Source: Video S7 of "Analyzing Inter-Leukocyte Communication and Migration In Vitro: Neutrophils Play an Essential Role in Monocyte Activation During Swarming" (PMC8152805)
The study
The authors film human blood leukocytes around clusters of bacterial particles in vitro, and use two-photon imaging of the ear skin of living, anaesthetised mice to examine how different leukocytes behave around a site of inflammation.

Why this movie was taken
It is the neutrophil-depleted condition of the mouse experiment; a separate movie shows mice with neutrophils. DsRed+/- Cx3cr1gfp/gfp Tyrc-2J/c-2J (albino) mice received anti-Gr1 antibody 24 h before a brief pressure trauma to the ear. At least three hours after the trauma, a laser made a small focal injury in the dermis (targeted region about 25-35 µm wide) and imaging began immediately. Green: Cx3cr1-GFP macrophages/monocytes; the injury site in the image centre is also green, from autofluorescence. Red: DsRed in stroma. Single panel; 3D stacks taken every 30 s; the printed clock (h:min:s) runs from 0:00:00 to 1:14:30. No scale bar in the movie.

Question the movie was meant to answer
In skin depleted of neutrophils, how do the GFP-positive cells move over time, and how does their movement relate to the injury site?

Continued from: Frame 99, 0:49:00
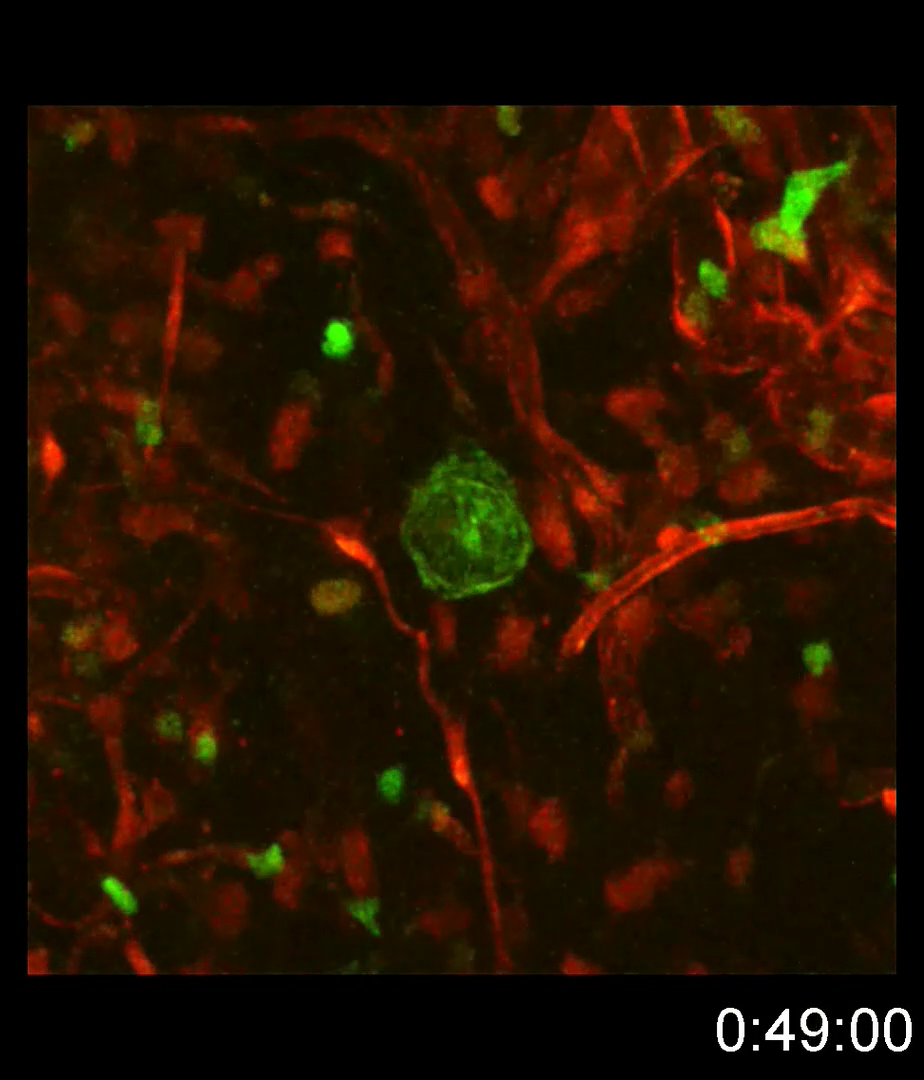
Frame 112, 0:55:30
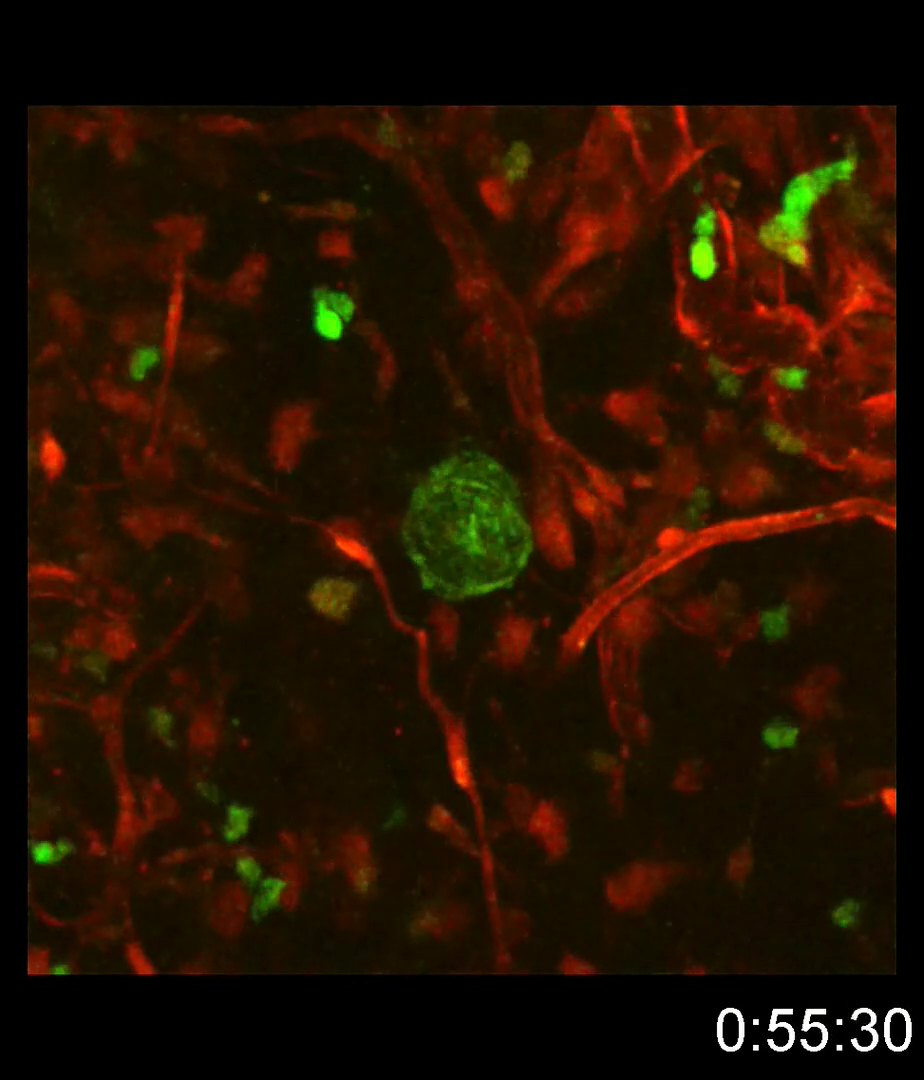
Nearly an hour after the injury, the GFP cells remain highly motile but still do not gather at the wound; as many moving cells end farther away as nearer. The cell left near the margin fades within about a minute, probably by changing depth. Its former partner crawls along the probable vessel, then moves off it, ending about 0.6 lesion widths farther out. Another cell farther out circles the lesion for about 0.7 widths with little net approach, while a dim cell on the vessel's other side edges inward. Below the lesion, several cells meet in a loose group about three lesion widths from its centre, so encounters occur without the wound as their focus. The cell that left its stromal strand, at rest again nearby, dims almost completely by 0:55, probably by leaving the imaged depth.

A dimmer GFP body emerges beside the bright round cell around 0:51, stretches away and rounds up beside it. This is probably a second cell passing in contact, since their brightness differs, although a protrusion is possible.

In dense stroma, the same crawling cell continues along the curved path for about another lesion width, reshaping as it goes, inside or alongside a vessel. A bright two-part body appears in that channel only in the last 30 seconds, more like blood-borne transit.

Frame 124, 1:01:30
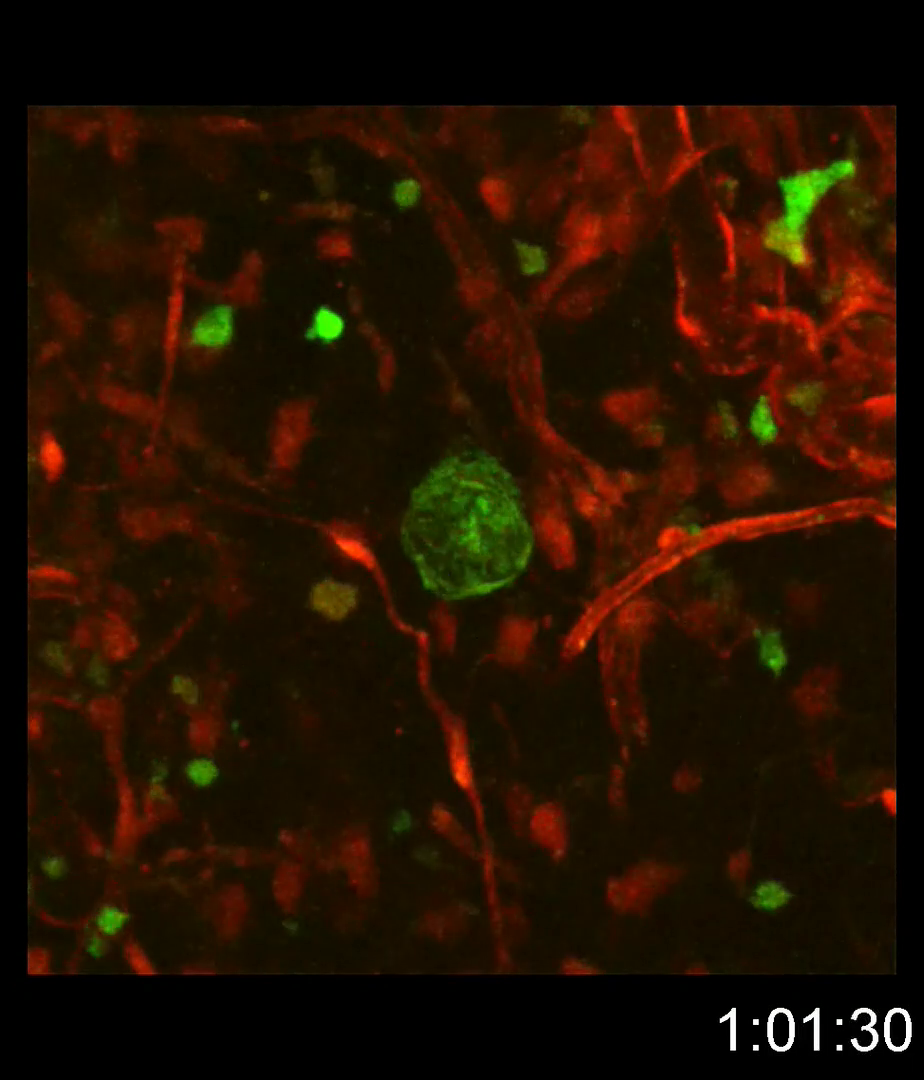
An hour after the injury, the GFP cells show their clearest drift toward the wound, yet still meet and part without gathering there. Nine of 13 clearly moving cells end nearer, by about 0.2 lesion widths on average, and only one ends farther; none comes within a lesion width of the margin. One follows the branching stroma for about 0.8 lesion widths (roughly 3-5 µm/min). However, two cells on the opposite side pass in opposite directions, the outward one then fading, and the loose group below breaks up as a pair probably runs outward. The bias is therefore weak and could still be chance.

The dimmer body beside the anchored bright cell pulls away completely, confirming a second cell rather than a protrusion. It then curves outward, while a cell from farther out crawls inward, and by 1:01:30 they overlap beside a stromal strand about 2.4 lesion widths from the lesion centre. They may be in contact or only stacked in depth.

In dense stroma, the crawling cell pauses, overlaps a dimmer cell near 0:59, then elongates and turns off the curved path toward the probable vessel. This could be exit from a vessel, but no wall marker confirms it. The two-part body is gone within 30 seconds, again suggesting transit.

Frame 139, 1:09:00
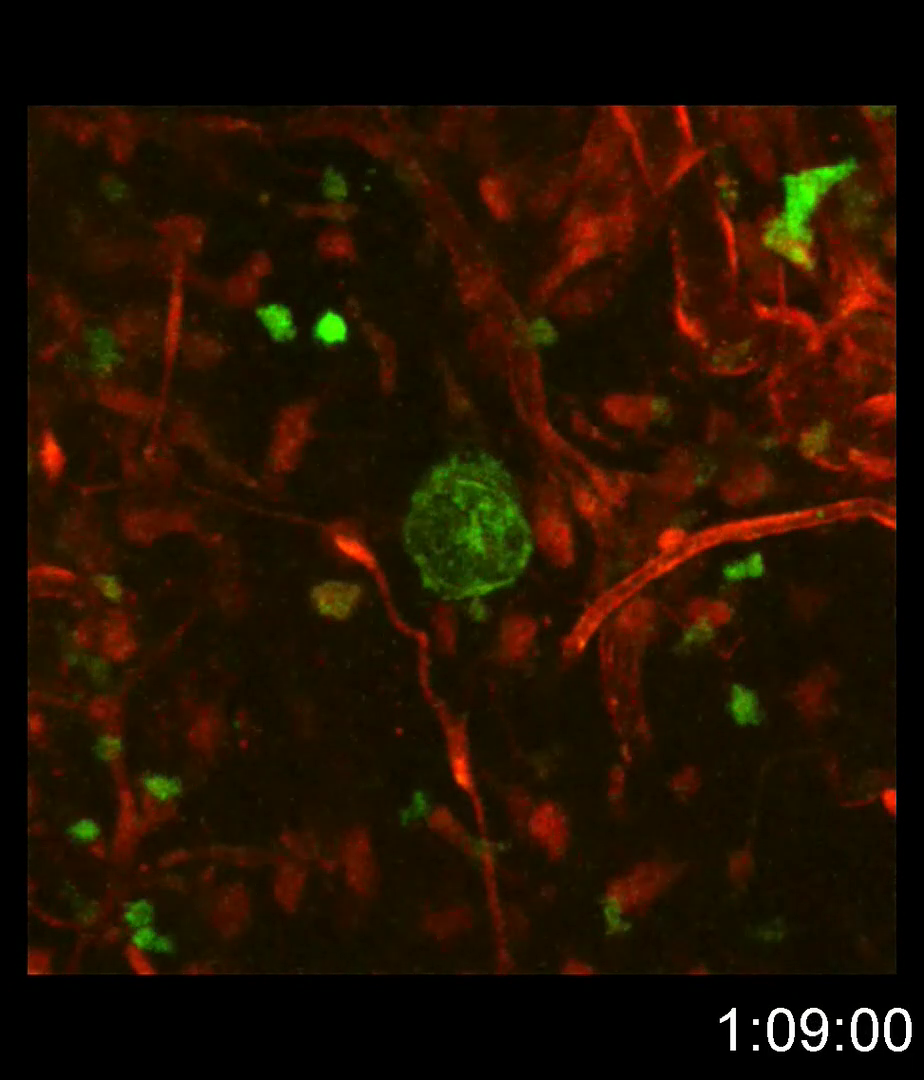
The GFP cells still do not collect at the wound, and several crawl past it. The cell that crawled along the curved path in the dense stroma now heads down to the probable vessel and crosses its line around 1:06:30, reshaping from a tapered wedge to a two-lobed body. It covers about 1.2 lesion widths (roughly 4-5.5 µm/min) yet ends only slightly closer, probably having passed over or under the vessel. Cells beyond the vessel shift the same way with little net approach, so matrix guidance or another local cue fits better than attraction to the lesion.

One cell does advance, by about half a lesion width along the broad stromal tract. The overlapping pair separates: one partner moves up beside the anchored bright cell, the other runs outward. A small dim body begins to bulge from the wound margin around 1:06:30 and is distinct by 1:08. No cell is seen approaching that point, so it probably comes from over, under or within the lesion, whose autofluorescence could hide a GFP cell; loose lesion material is also possible.

In dense stroma, bright bodies appear around 1:06:30, lie farther along the curved path at 1:07:30 and are gone by 1:08, again suggesting blood-borne transit.

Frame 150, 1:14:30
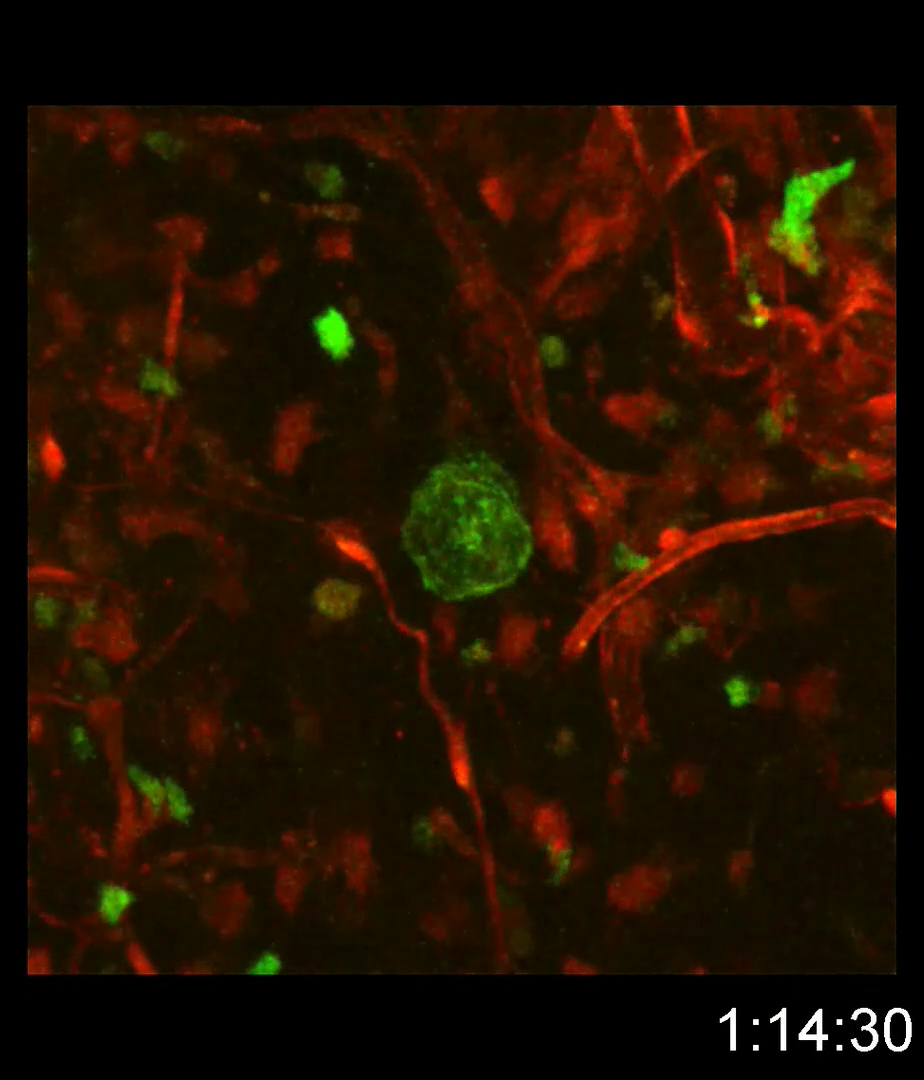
The GFP cells end the movie still crawling individually, with no cluster at the wound after 75 minutes. The body at the margin brightens, peels off by 1:11 and moves about a third of a lesion width away, changing shape, so it is probably a motile cell that the lesion did not hold.

Approach is still possible. The two-lobed cell beyond the probable vessel reverses its earlier drift, crosses the vessel's line and covers nearly a lesion width inward (roughly 4-6 µm/min), ending about three-quarters of a width from the margin. Another cell drifts inward from the opposite side.

Cells also meet elsewhere: the partner of the anchored bright cell reaches it by 1:11 and overlaps it into one body by 1:14:30, two cells in the lower stroma join up, and a neighbouring pair splits.

Motility is therefore intact, while attraction to the wound is weak and not retained. In the study's neutrophil-replete movie, with the same Cx3cr1 genotype, DsRed-positive cells swarm into the wound within about 25 minutes and GFP cells gather around them from about 35 minutes. Fractalkine-receptor loss therefore cannot by itself explain the failure here. Missing neutrophil relay is a good candidate, but anti-Gr1 can also remove some monocytes and macrophages (PMC4220669).

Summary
In this mouse dermis, GFP-positive monocytes and macrophages crawl actively but do not assemble around a laser wound. In other work, dying cells release danger signals and neutrophils amplify them into a swarm; here neutrophils were depleted, and the DsRed-positive bodies stay in place with no swarm. By 0:06:30 the GFP cells change shape as they crawl, probably by amoeboid movement, and through 0:24:30 they do not converge. More move inward than outward around 0:32:30, but the leader comes within a third of a lesion width near 0:35 and backs off while its follower turns back. Two cells come within about 0.2-0.3 lesion widths near 0:45-0:47, then separate. A slight inward drift around 0:55:30-1:01:30 brings none to the margin. A dim body emerges from the margin from about 1:06:30 and leaves by 1:11; another cell approaches by 1:14:30. Runs of roughly 2-8 µm/min assume the lesion's targeted size; the lesion is probably larger and true speeds higher, because the cells would otherwise be only 5-7 µm across. A large cell in the dense stroma only remodels in place, so the GFP population is mixed.

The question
The GFP-positive cells move individually, with runs, turns, pauses and reversals, and their movement has little lasting relation to the wound. Across the eleven intervals, 144 clear cell movements include 57 ending nearer and 53 ending farther (a cell can count in more than one interval). None is seen to stay at the margin. The scattered cells at 0:00:00, 0:24:30, 0:41:30, 0:55:30 and 1:14:30 show the lack of clustering, while 0:32:30-0:49:00 shows approach followed by retreat.

The comparison movie sharpens this. In the neutrophil-replete mouse, DsRed-positive cells swarm into the wound within about 25 minutes, and GFP cells then gather: they cover about 2-4% of the zone around the lesion at first and about 21% by 72 minutes. Here that figure stays at or below about 1.4%. The genotype is the same, so fractalkine-receptor loss cannot by itself explain the failure. Neutrophil loss fits, but this is one movie of each kind and anti-Gr1 can also remove some monocytes and macrophages (PMC4220669). A weak inward bias needs three-dimensional tracking, and autofluorescence could hide a few cells over or under the lesion.

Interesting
1. GFP bodies repeatedly flash along curved channels in dense stroma, usually for one 30-second stack (for example 0:12:30, 0:24:30, 0:37:30 and 0:45:30). When flashes span neighbouring stacks, the later bodies lie farther along the path, as at 0:34:30-0:35:00, so they are probably blood-borne cells in a vessel. Another cell crawls along the same path from about 0:38, turns off it around 1:00 and probably reaches the wound's neighbourhood by 1:14:30; it may have left a vessel. Fairly sure of transit, unsure of the exit. Test with an intravascular dye and faster imaging.

2. A round cell on a stromal strand stays put until about 0:34, then elongates and crawls off, while another round cell remains and is met by a second cell. Rest may be a reversible adhesive state. The switch is fairly certain, its cause unknown. Test by blocking integrins and tracking the actin cytoskeleton.

3. A compact body with signal in both channels sits within a lesion width of the wound throughout, without visible processes reaching it. It could be an unresponsive resident macrophage, a cell holding DsRed debris, or an autofluorescent cell. Identity is uncertain. Test with spectral imaging and macrophage and mast-cell markers.

